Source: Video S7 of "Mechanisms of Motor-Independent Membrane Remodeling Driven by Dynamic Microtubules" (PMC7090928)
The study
The authors combine purified proteins, without cells, to test how dynamic microtubules interact with cargo through the microtubule end-binding protein EB3 and a partner, MTLS, that carries an EB-binding motif. Other experiments in the study use lipid vesicles or trapped beads as cargo.

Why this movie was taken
Here the cargo is a streptavidin-coated quantum dot (Qdot705, red), with no external load and no membrane. Microtubules (cyan, HiLyte488-tubulin, pig tubulin) grow from stabilised seeds attached to the glass. Left panel: 15 nM Bio-mCherry-MTLS, a biotinylated dimer that can attach to the streptavidin on the Qdots, plus 100 nM mCherry-EB3; both are green and cannot be told apart by colour. Right panel: 100 nM mCherry-EB3 (green) without Bio-mCherry-MTLS. TIRF microscopy at about 30 °C, channels imaged sequentially at a 1.3 s interval; playback 15 frames per second. Scale bar 5 µm. No clock is printed.

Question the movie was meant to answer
How do the Qdots behave relative to dynamic microtubules with and without Bio-mCherry-MTLS, when EB3 is present in both cases?

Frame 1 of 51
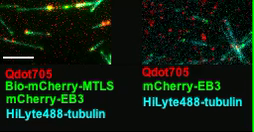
Microtubules here grow from stabilised seeds on the glass by adding GTP-tubulin at their ends. From other work, EB3 recognises the freshly added, nucleotide-dependent lattice and exchanges on and off within about a second or less, so its comet follows a growing end although no single molecule travels with it. MTLS carries an EB-binding motif, and its biotin can grip the streptavidin on a Qdot. A Qdot holding several MTLS dimers could therefore make many weak, renewable contacts with EB3. The experiment asks whether those contacts suffice to couple cargo to a microtubule without a motor, membrane or load.

With MTLS present, Qdots already sit on microtubules: several coincide with strong mCherry signal at filament ends, and others lie along the shafts, including a bundle-like stretch. This fits MTLS-EB3 bridging, though mCherry cannot say which protein is where. Without MTLS, EB3 still marks some filament ends, but most Qdots lie off the microtubules, including the largest cluster, probably stuck to the glass or passing near it. The few overlaps, as at the filament crossing, could be chance. One frame cannot show which ends are growing or whether any Qdot moves with them.

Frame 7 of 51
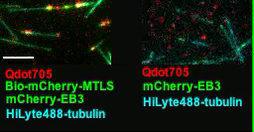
With MTLS and EB3 both present, a growing microtubule end now appears to carry a Qdot outward. The filament below the bundle lengthens by about 1.5 µm, and a faint Qdot signal near its advancing tip in frame 1 is still there, more distinct, in frame 7. Because single EB3 molecules exchange quickly, the Qdot probably keeps its place through several MTLS-EB3 contacts that re-form on fresh lattice as the old sites age. The brighter Qdot near the same filament's opposite end barely moves, so binding alone does not ensure transport. The filament below also elongates but shows no clear Qdot at its tip, so growth does not need cargo. A new Qdot settles on the bundle.

Without MTLS, microtubules still grow and pivot, with EB3 on some ends, but the large Qdot cluster stays put. The overlap at the crossing fades, favouring chance. One Qdot recurs beside a filament end without clear travel and may be glass-bound.

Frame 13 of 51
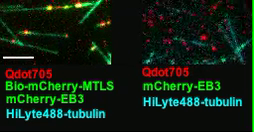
The growing microtubule end goes on carrying its Qdot when MTLS is present, which strengthens the earlier reading. Over this interval the Qdot moves outward by about another 1.4 µm in step with the tip, staying at the end instead of being left on the lattice. That steadiness argues against chance encounters and fits several MTLS-EB3 contacts breaking on ageing lattice and re-forming ahead, with tubulin addition probably biasing the Qdot's thermal motion. The Qdot near the opposite end shifts only slightly, and the bundle's bright spots hold position, so shaft-bound cargo lacks this directed motion. Another Qdot persists where two filaments cross. The filament below and the one beside the bundle each gain at least 1 µm without a clear Qdot, so capture is occasional.

Without MTLS, the large cluster stays put, and a second bright Qdot appears near it, off the filaments, and remains there, probably glass-bound. Other Qdots come and go without tracking an end. The patchier microtubules may be fluctuating out of the TIRF field, so shortening is uncertain.

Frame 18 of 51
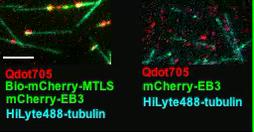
With MTLS present, the growing microtubule end carries its Qdot through about another 0.6 µm of growth, at an unchanged pace, and then loses it. By frame 18 the filament has swung toward its neighbour, its tip is bare, and it is at most about 0.2 µm longer, so the loss coincides with near-arrest of growth. Probably the EB-binding sites ran down as tubulin addition faltered, and the weak MTLS-EB3 contacts let go together. Blinking, or the end lifting out of the TIRF field during the swing, could also hide the Qdot.

At the opposite end, the stretch beyond the bright Qdot disappears, probably by shortening, and leaves the Qdot at or near the terminus, only about 0.3 µm inward. The bundle's long outer extension is also about 2 µm shorter by frame 18, its end bare. The filaments below and beside the bundle keep growing without cargo, while bundle-bound Qdots stay put.

Without MTLS, a filament reappears with strong EB3 at its end but no Qdot, so EB3 alone does not capture cargo here. The large cluster stays fixed; its neighbour dims in place.

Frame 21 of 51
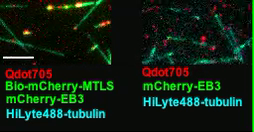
With MTLS present, the microtubule that carried the Qdot switches to shortening and loses all of its visible length, about 6 to 7 µm. It loses nearly half by frame 19 and the rest by frame 21, roughly ten times faster per frame than it grew. Probably its stabilising cap was lost and GDP-tubulin protofilaments peeled apart. Its tip was already bare, so cargo-following by a shrinking end is untested here. The bright Qdot at its other end survives with a short mCherry-positive stub, probably the stabilised seed, which explains its immobility. The bundle's outer extension collapses too, losing about another 5 µm by frame 21; its end shows no Qdot, and the bundle's own Qdots stay.

The bare filament beside the bundle has a Qdot at its tip by frame 19 and keeps it as it advances slightly, which supports capture by growing ends. This tip lay only about 1.3 µm from the tip that lost its Qdot, so the same particle may have been handed over, although neither tip shows it in frame 18.

Without MTLS, the mid-field filament elongates slightly; a Qdot signal weakly overlaps its EB3 end in frames 19–21 but is not seen to travel. The large cluster remains fixed.

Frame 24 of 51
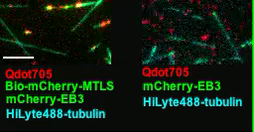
With MTLS present, the second capture also proves temporary. The microtubule beside the bundle keeps its Qdot at the tip through frame 22, then is clearly bare by frame 24, although it has grown about 0.7 µm. Here growth continues past the loss, so release does not require the end to stop. Probably all the MTLS-EB3 contacts released, or the Qdot slipped back onto older lattice; blinking remains possible. The long filament in the lower corner loses the stretch beyond the short filament by frame 22 and most of the rest, back toward the corner, by frame 24. This stepwise retreat from the outer end favours shortening over swinging out of the TIRF field. The Qdot-bearing short filament it crossed stays in place. The low filament adds about 0.5 µm without cargo.

Without MTLS, a filament grows about 0.6 µm with EB3 concentrated at its tip but carries no Qdot, so EB3-rich growth again fails to recruit cargo. A strand alongside it disappears, and the large cluster remains fixed. The mid-field filament reaches past its former Qdot neighbour's position, but that Qdot fades instead of moving with the end.

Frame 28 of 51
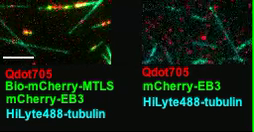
With MTLS present, the microtubule beside the bundle keeps growing with a bare tip, adding about 0.7 µm, while a Qdot shows on its shaft. That Qdot is about 1.7 µm behind the tip in frame 25 and about 2.7 µm behind in frame 28, having moved some 0.8 µm backwards as the tip advanced. It is not tracking the end. Probably a few MTLS-EB3 or MTLS-lattice contacts hold it loosely on older lattice, where it can diffuse without the end's forward bias; it may be the cargo the tip just lost, though a new arrival cannot be excluded. The bundle starts to regrow its lost extension, sending an mCherry-positive end about 1 µm past its outermost bright Qdot, which stays put, so nearby bound cargo does not always transfer to new growth.

Without MTLS, the long filament grows nearly 1 µm with EB3 still bright at its tip through frame 28. This end passes close to a Qdot that has stayed at one spot, yet does not carry it along, so an EB3-rich end alone does not pick up a nearby particle here. The EB3-marked part of the mid-field filament vanishes by frame 27, through shortening or leaving the TIRF field. The large cluster does not move.

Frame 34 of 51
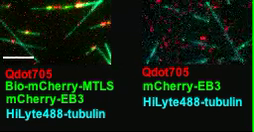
With MTLS present, microtubules regrow from their seeds and leave the seed-bound Qdots behind. The stub that survived the earlier collapse extends about 1.3 µm on one side and less on the other, while its Qdot stays put, which supports my reading of it as a seed. The bundle's end and the microtubule beside it each grow about another 1 µm with bare tips. The latter's shaft Qdot, dim in frames 30–31, returns roughly 0.8 µm tipward by frame 34, so it moves both ways, as expected for diffusion along the lattice.

Two microtubules shorten. The low filament loses about 4 µm by frame 34, probably by catastrophe, with a bare tip. The filament ending near the bundle's outer extension carries a shaft Qdot; between frames 30 and 31 it loses about 3 µm, back to near this Qdot, which by frame 33 sits at the remaining end about 0.7 µm closer to the base. The shrinking end did not strip it off, but sliding and diffusion cannot be told apart. The short lower-corner filament loses one extension, then sprouts slightly at its opposite end, its Qdot unmoved.

Without MTLS, Qdots briefly overlap filament ends around frames 31–33, but none travels with growth, and the large cluster stays fixed.

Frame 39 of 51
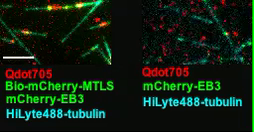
With MTLS present, cargo bound on older lattice stays behind while microtubule ends grow away bare. Beside the bundle, the shaft Qdot holds position from frame 34 through frame 37, about 3.4 µm behind the advancing tip, and is gone by frame 39, by detaching or going dark. The short filament in the lower corner keeps its mCherry and lengthens, but its Qdot signal drops sharply by frame 36 and stays weak. Possibly one of several particles left or blinked off, so attachment near a seed may also be reversible. The regrowing stub adds about 1 µm on one side, its Qdot nearly stationary.

The low filament goes on shortening: the stretch still visible beyond the crossing in frame 34 is mostly lost by frame 36, and by frame 37 the remnant ends at or near its stationary Qdot, probably on the seed. That Qdot stays bound as the bare end retreats to it.

Without MTLS, two EB3-marked ends advance about 0.5 µm without a Qdot. A Qdot overlaps EB3 on the long filament in frame 39, but a single-frame coincidence cannot show binding. The large cluster stays fixed.

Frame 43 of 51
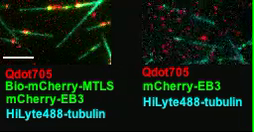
With MTLS present, microtubule growth continues to outrun the bound cargo. The bundle's end, the microtubule beside it and the stub each add about 1 µm with bare tips, while Qdots on the bundle and stub stay put. The short lower-corner filament elongates while its Qdot signal stays weak but not absent, so partial loss or dimming of its cargo fits better than complete detachment. By frame 43 the long filament crossing the low remnant has lost its outermost visible stretch and dimmed beyond the crossing. That may be the start of shortening, but defocus is possible.

Without MTLS, the long filament retreats from its outer end: its tip is back in view by frame 40, and it loses roughly 3 µm by frame 42 and about 3 µm more by frame 43, which favours catastrophe over leaving the TIRF field. The EB3-Qdot overlap stays in one place through frame 42, fading steadily; video compression may prolong such a ghost, so lasting binding is not shown. It vanishes as the retreating end passes and is not visibly carried along. The mid-field filament's EB3-marked end advances about 0.7 µm without a Qdot, and the large cluster stays fixed.

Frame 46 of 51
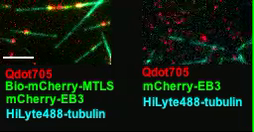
With MTLS present, microtubules keep elongating with bare tips while their Qdots stay near the seeds. The bundle's end, one end of the stub and the lower-corner filament add roughly 0.5 to 0.75 µm each, and the filament beside the bundle somewhat less. New EB-binding lattice thus still does not draw bound Qdots forward. The long filament crossing the low remnant fades by frame 45 and is gone across the crossing by frame 46, probably by depolymerising. A short piece on its far side persists and may be its seed, so I can no longer say which end shortened. The Qdot at the crossing stays on the low remnant.

Without MTLS, the filament above the large cluster loses about 1.4 µm from its end by frame 45, then vanishes, consistent with continuing catastrophe; no Qdot visibly follows. The mid-field filament's far end advances about 0.7 µm and its opposite side also seems longer, but neither end carries a Qdot. The large cluster stays fixed beside the shaft.

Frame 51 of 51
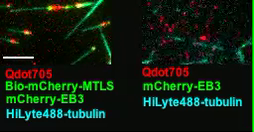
With MTLS present, several microtubules shorten while others keep growing, and their Qdots stay near the seeds. The regrown stub loses about 4 µm from one end, mostly by frame 49, while its opposite end gains about 0.5 µm, so catastrophe is local to an end. The lower-corner filament loses one extension by frame 49, leaving its Qdot signal, somewhat brighter again by frame 51, at that end; a return of signal in place argues for blinking or rebinding rather than simple loss. The microtubule beside the bundle loses about 2.5 µm by frame 51. All three shrinking tips were bare when they began. The bundle's end adds about 1 µm and the low remnant regrows past its Qdot, both without carrying cargo. The short piece I suggested was a seed is gone by frame 48, so it was probably residual lattice.

Without MTLS, filaments fade and fluctuate, and no Qdot follows an end; the large cluster never moves.

Overall, MTLS lets Qdots bind microtubules, occasionally ride growing ends, in two visible episodes, both temporary, and sometimes wander along older lattice. EB3 alone produced neither stable binding nor tracking here.

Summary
Microtubules grow by adding GTP-tubulin, and their fresh lattice recruits rapidly exchanging EB3 (subsecond in PMC6398475). Several MTLS dimers on one Qdot can probably make weak, renewable contacts with EB3, so cargo can follow an end without a motor. Times are in frames because no clock is printed; every third frame repeats the one before, so there are 34 separate images. Growth of about 0.35 µm per image would be some 16 µm/min at 1.3 s each, far above the 20 nm/s (1.2 µm/min) of another EB reconstitution (PMC6398475), so images were probably dropped.

With MTLS, Qdots occupied microtubules and bundles from frame 1. One growing end carried a Qdot about 3.6 µm through frame 16, but was bare and hardly longer by frame 18; the filament then shortened to a stub by frame 21, as the bundle's outer extension also collapsed. A second filament, its tip nearby, carried a Qdot from frame 19 through 22, was bare by 24 and kept growing. A Qdot on its shaft then wandered about 0.8 µm backward and forward until frame 37. New ends grew without visible cargo, while most bound Qdots stayed near probable seeds or on the bundle. No catastrophe was seen to start from a tip carrying a Qdot.

Without MTLS, microtubules grew and shortened with EB3 at some ends, but no Qdot travelled with an end. The large cluster stayed fixed, probably on the glass.

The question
The movie answers partly. With MTLS and EB3, Qdots bind microtubules, often for the whole movie, and occasionally move with growing ends. Frames 1–16 show the best run; frames 19–22 show a shorter one, only three separate images, and frames 18 and 24 show that riding is temporary. With EB3 alone, growing ends in frames 18, 24, 28 and 39 carry no Qdot, even when one passes close to a stationary particle, and none tracks through frame 51. Brief overlaps with EB3, in frames 19–21, 31–33 and 39–42, did not travel.

The contrast supports MTLS as the coupler. Two episodes in one field cannot give a frequency, may involve one particle handed between tips, and blinking may hide releases. Pulling by shrinking ends was not properly tested: one end retreated about 3 µm to a shaft Qdot (frames 30–33), which stayed at the new end and lay about 0.7 µm farther back, within what diffusion could give.

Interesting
1. *Qdots on probable seeds persist through repeated regrowth* (frames 21–51). In another movie of the study, GFP-MTLS itself forms stationary bright stretches that persist while ends regrow from them. EBs bind GMPCPP lattice, a common seed material, much more weakly than GTPγS lattice (PMC3368265), so direct MTLS-lattice contacts may hold this cargo. I am confident of the persistence, less so of seed identity. Separately labelled seeds and Qdot dwell times with each protein omitted would test this; an unconjugated MTLS control would reveal any direct Qdot-seed binding.

2. *Cargo loss may or may not accompany failing growth.* The first tip advanced steadily through frame 16, hardly lengthened by the image in which it was bare, then collapsed; the second kept growing for many frames after release. Loss of EB-binding sites before catastrophe could release cargo in the first case but not the second. With two events this is weak; many kymographs with separately coloured EB3 and MTLS would test it.

3. *mCherry decorates shafts more continuously with MTLS*, where EB3 alone looks patchier. GFP-MTLS faintly lines shafts in another movie of the study, and the study describes this shaft binding as EB3-independent, so MTLS probably adds lattice binding, which would also explain Qdots diffusing on shafts. Confidence in this comparison is limited because display contrast and total mCherry differ. Matched exposures, distinct fluorophores and MTLS without EB3 would test it.

